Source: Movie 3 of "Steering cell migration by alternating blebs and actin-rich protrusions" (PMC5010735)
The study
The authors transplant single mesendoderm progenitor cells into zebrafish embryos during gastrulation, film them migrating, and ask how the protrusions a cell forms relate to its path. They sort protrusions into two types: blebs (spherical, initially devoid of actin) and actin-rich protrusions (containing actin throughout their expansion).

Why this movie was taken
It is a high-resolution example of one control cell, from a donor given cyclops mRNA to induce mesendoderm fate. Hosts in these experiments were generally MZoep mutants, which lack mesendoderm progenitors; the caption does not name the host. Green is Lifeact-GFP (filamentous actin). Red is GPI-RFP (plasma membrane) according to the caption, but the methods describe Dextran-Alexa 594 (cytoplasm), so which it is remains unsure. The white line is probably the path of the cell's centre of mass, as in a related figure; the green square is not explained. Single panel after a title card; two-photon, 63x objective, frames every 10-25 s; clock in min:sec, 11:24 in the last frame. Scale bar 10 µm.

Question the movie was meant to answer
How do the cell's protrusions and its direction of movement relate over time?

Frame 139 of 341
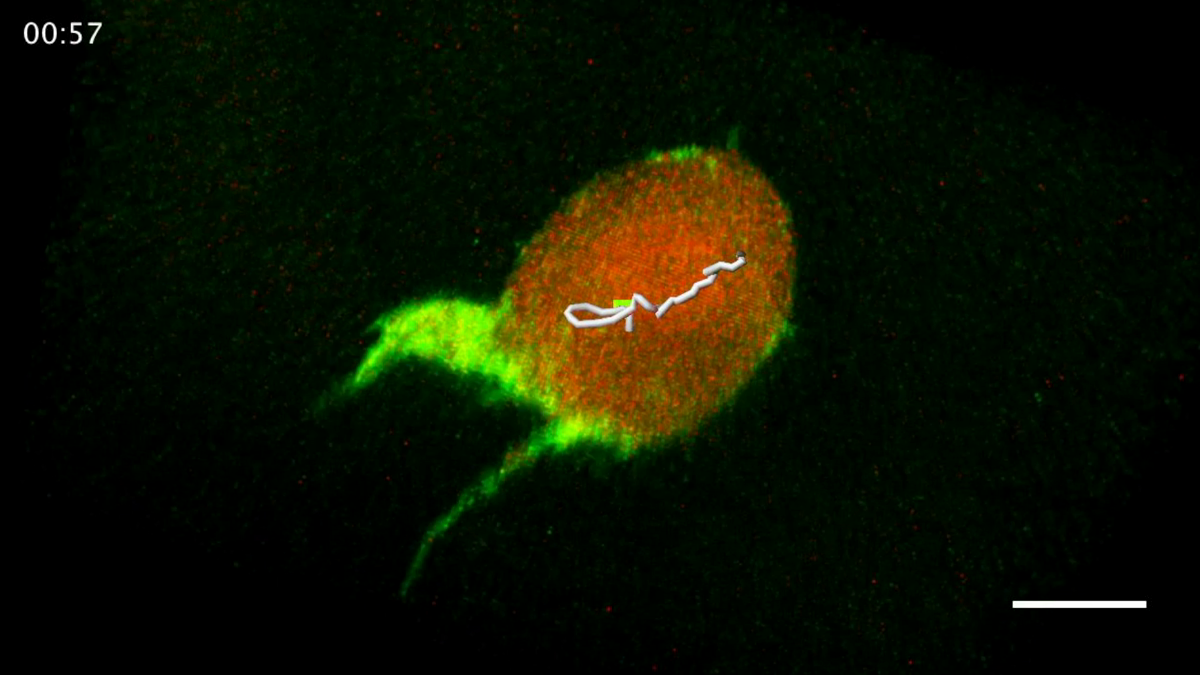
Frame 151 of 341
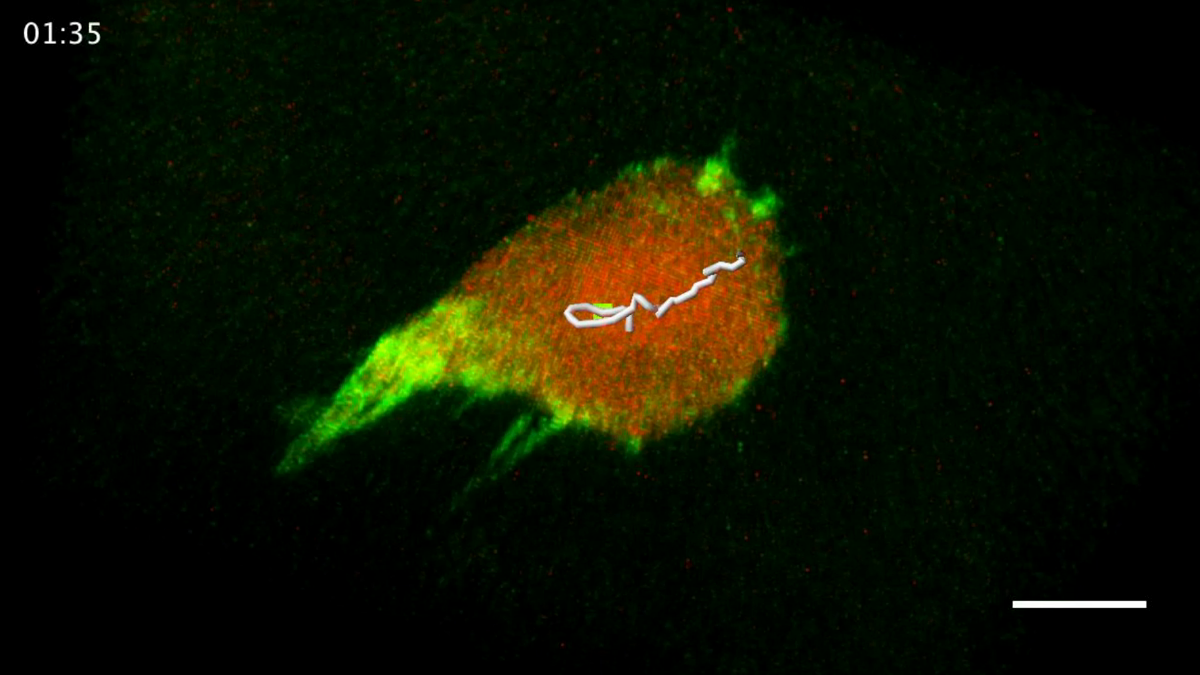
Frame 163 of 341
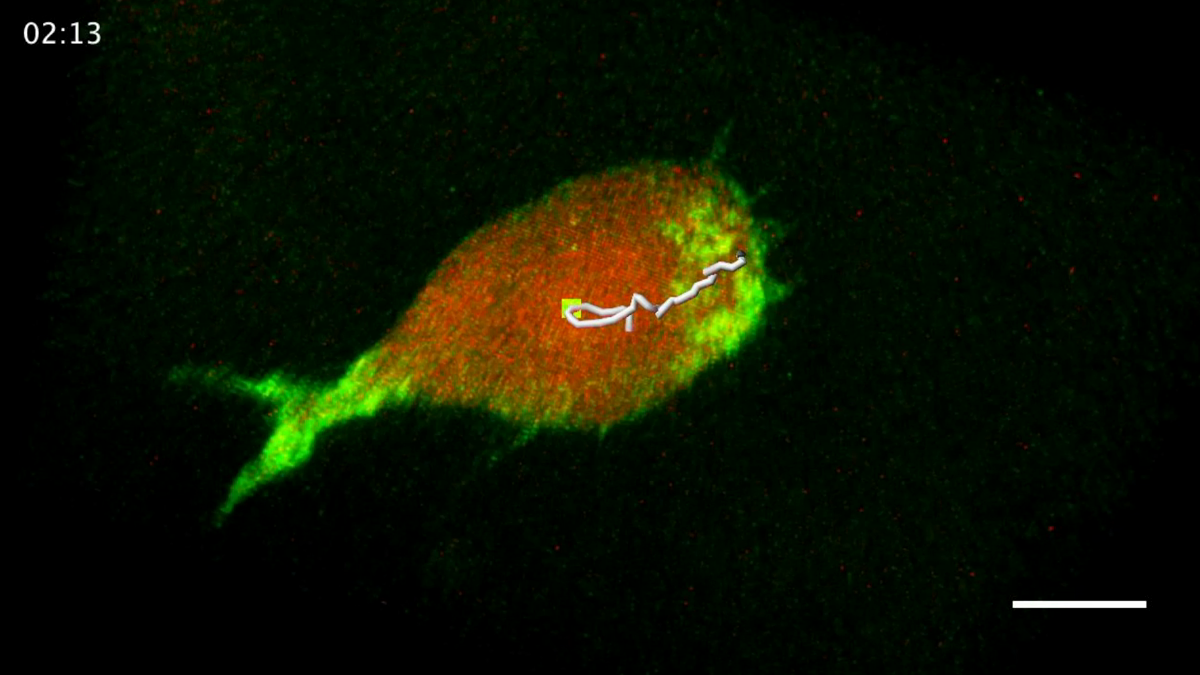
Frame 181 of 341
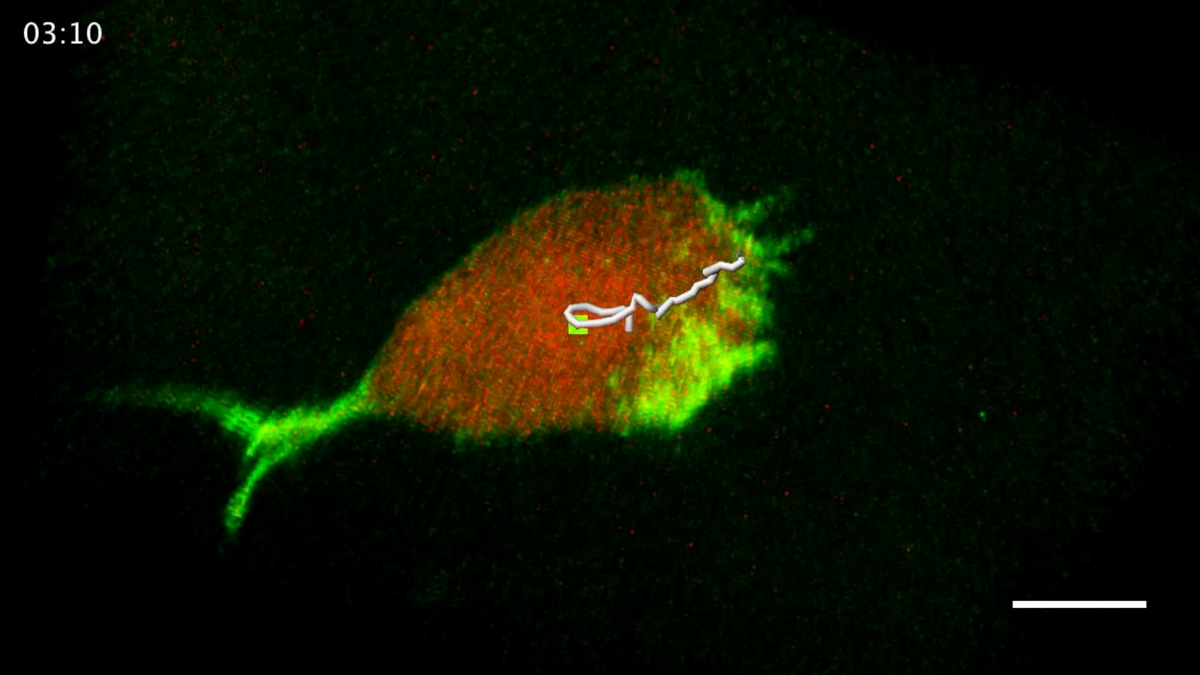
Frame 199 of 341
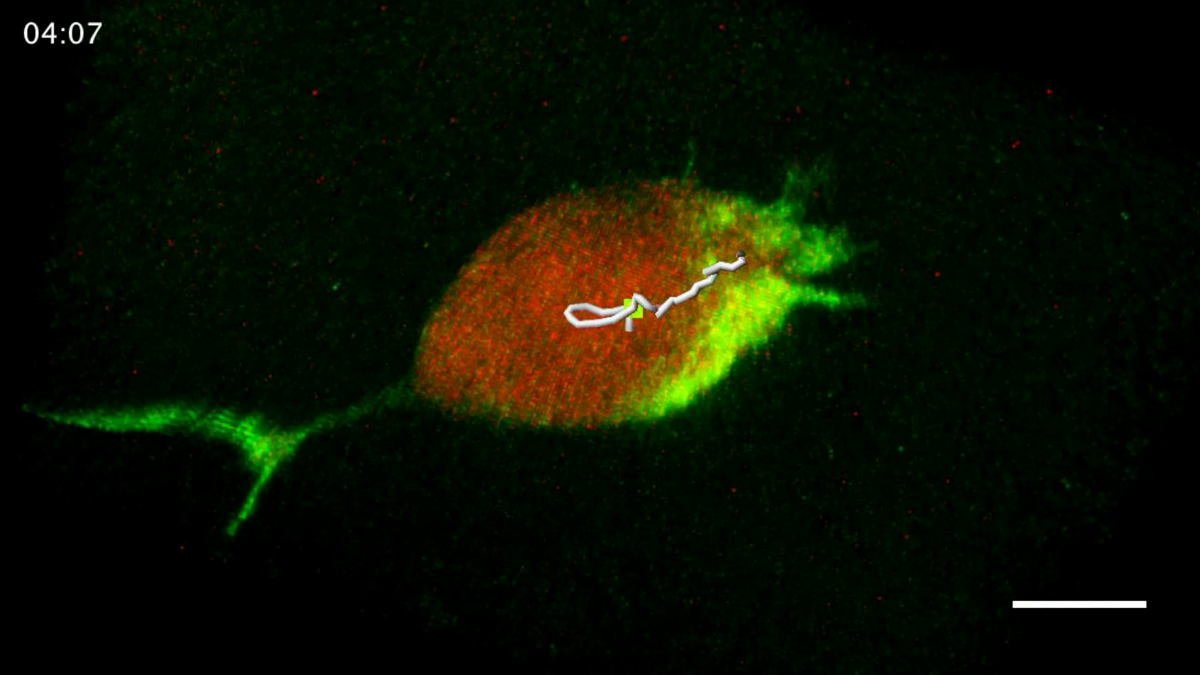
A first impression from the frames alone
Actin builds up for over half a minute at an edge that is still retreating, before that edge protrudes. Foci at 01:35 become streaks at 01:54 and a broad band at 02:13, while this edge is still pulled in behind the old front. Clear outgrowth follows at about 02:51-03:10. The streaks and part of the band lie inside the cell outline, so the domain may start on the upper or lower surface and reach the edge later. Inference: the future front may be primed as rear cortex or as surface ruffles and then converted to protrusion. That would be a rear-to-front switch at one site, not protrusion from a blank membrane.

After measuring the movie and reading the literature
Actin gathers at a withdrawing edge before protrusion
In one fish embryo cell that reversed direction, actin built up for about a minute on the side still being pulled in, before that side grew out, though the first bright spots were not where the outgrowth finally came.

What cannot be tested here comes first: no z position, Rac, Arp2/3, myosin or force data exist in these files, so the cause is open. The first reader's idea of a rear-to-front switch at one site also ran into a contrary measurement, given below.

This cell first crawls left behind a bright actin arm, then reverses. The movie holds 37 real images 19 s apart. Excess actin at the right pole is nil at 76 s, appears as foci at upper right at 95 s, and grows to 45 units at 133 s and 76 at 171 s. From 76 to 152 s the outline, taken from the red channel alone, moves inward by about 2-3.4 um at all seven angles. The body centre moves left until about 152 s, so this pole is still the rear. Broad outgrowth comes at 190-228 s. The observation stands, for one reversal in one cell.

The order differs by sector. In 4 of 7, actin precedes the edge's turn by about 20-95 s and stays. In 2 of 7 (lower right) the edge turns first, as recoil would give. In 1 of 7 (+60 deg, where the first foci lay) actin is nearly gone by 171 s and the edge has not grown out. The domain sweeps along the pole. Nor was the membrane blank: short spikes were there beforehand.

I favour a protrusive domain starting at the rear while the old front still drags the body; old-arm actin is already falling when it appears. Contractile rear cortex is not excluded. Optical-axis protrusion is disfavoured by Fig S3C but not excluded, because the rendering angle is unknown.

It does not clearly repeat. Movie 1 has one reversal with actin at 722-741 s before advance at 798-817 s, but on a mostly stalled edge. Automated onsets gave 0 of 9 and 1 of 19 in Movies 1 and 2, though the detector missed that reversal. In all 3 cells actin peaks after outward velocity over the whole movie, and about 40% of sector-times here are retreating anyway, so one case could be chance.

The paper uses this movie for reorientation by a new actin-rich protrusion; I saw no actin-versus-edge timing in the parts read. Nearest is PMC8942371: Rac1 activity rises during retraction, 20-30 s before protrusion. What is left is an F-actin view of this in one embryo cell reversing: a new case of a known kind.

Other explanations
1. Contractile rear cortex later converted to a front (about 15%). For: the pole retreats while actin brightens. Against: patchy, streaky actin with spikes, continuous with later protrusion, and the first-lit sector (+60) did not grow out. Myosin not imaged, so not excluded.

2. Protrusions already growing along the optical axis, seen in projection (about 10%). For: 43-59% of the excess is inside the outline. Against: Fig S3C, protrusions lie almost entirely perpendicular to the yolk-ectoderm axis (POP 0.951). The rendering angle is unknown, so not excluded.

3. Coincidence of body translation and recoil with an unrelated actin onset (about 12%, and a contributor in any case). For: the whole body shifts left then right; lower sectors turn before actin; about 40% of all sector-times in this movie retreat faster than 0.5 um/min, so one onset during retreat is not rare by chance. Against: in 4 of 7 sectors actin precedes the turn and stays.

4. Saturation, scaling, bleaching or segmentation artefact (<3%). Against: red-only outlines at three thresholds; saturation at most about 1%.

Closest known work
Nearest: PMC8942371 (opened by keyword), Sci Adv 2022. Rac1-GTP rises during retraction, peaks at maximal retraction velocity, and is high 20-30 s before protrusion starts; the authors infer dense F-actin that brakes retraction. Same: a protrusive programme switches on at a retracting edge. Different: Rac1 sensor in local edge cycles; F-actin not analysed. Left as new: F-actin seen doing this during one whole-cell reversal in an embryo.

PMC7153896 (opened), PLoS One 2020. Cells on microlanes lose their front, the trailing edge stalls, and a new lamellipodium forms at the opposite end. Same: new front at the old rear. Different: in vitro, coarse timing, after a stall. My Movie 1 event resembles this.

PMC7380942 (opened), eLife 2020. Rac1/RhoA waves travel from the front to the contracted rear, which then retracts and the original pattern resumes. Different: no stable reversal.

PMC4766498 (opened), Sci Rep 2016. Rho GTPases and Lifeact in induced protrusion/retraction; no spontaneous reversal in the passages read.

PMC2994655 (opened), PLoS Biol 2010. Same cell type and protrusion classes; no actin-versus-edge timing in the passages read.

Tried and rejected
Measurements that went against the reading:
- Whole-movie cross-correlation: actin peaks AFTER outward velocity in 3 of 3 cells (57, 38, 61 s; r = 0.38, 0.51, 0.27 against rotation-null maxima 0.31, 0.34, 0.22), so 'actin leads protrusion' is not general.
- Onset clusters with retreat then advance: 1 of 1 here, 0 of 9 in Movie 1, 1 of 19 in Movie 2. Retreat before onset (V<0): 33% in Movie 1 against 53% baseline, 63% in Movie 2 against 49%. No consistent enrichment.
- Two of 7 sectors turn before actin; one of 7 loses actin without outgrowth.
- Movie 1's reversal starts on a mostly stalled edge.

Limits: the onset detector missed the Movie 1 reversal visible by eye, so its negative counts are weak. The arm-tip tracker failed (constant 2 um, probably the clock text) and was discarded. A centroid-plus-radius edge measure agrees that the pole is still in at 152-190 s.

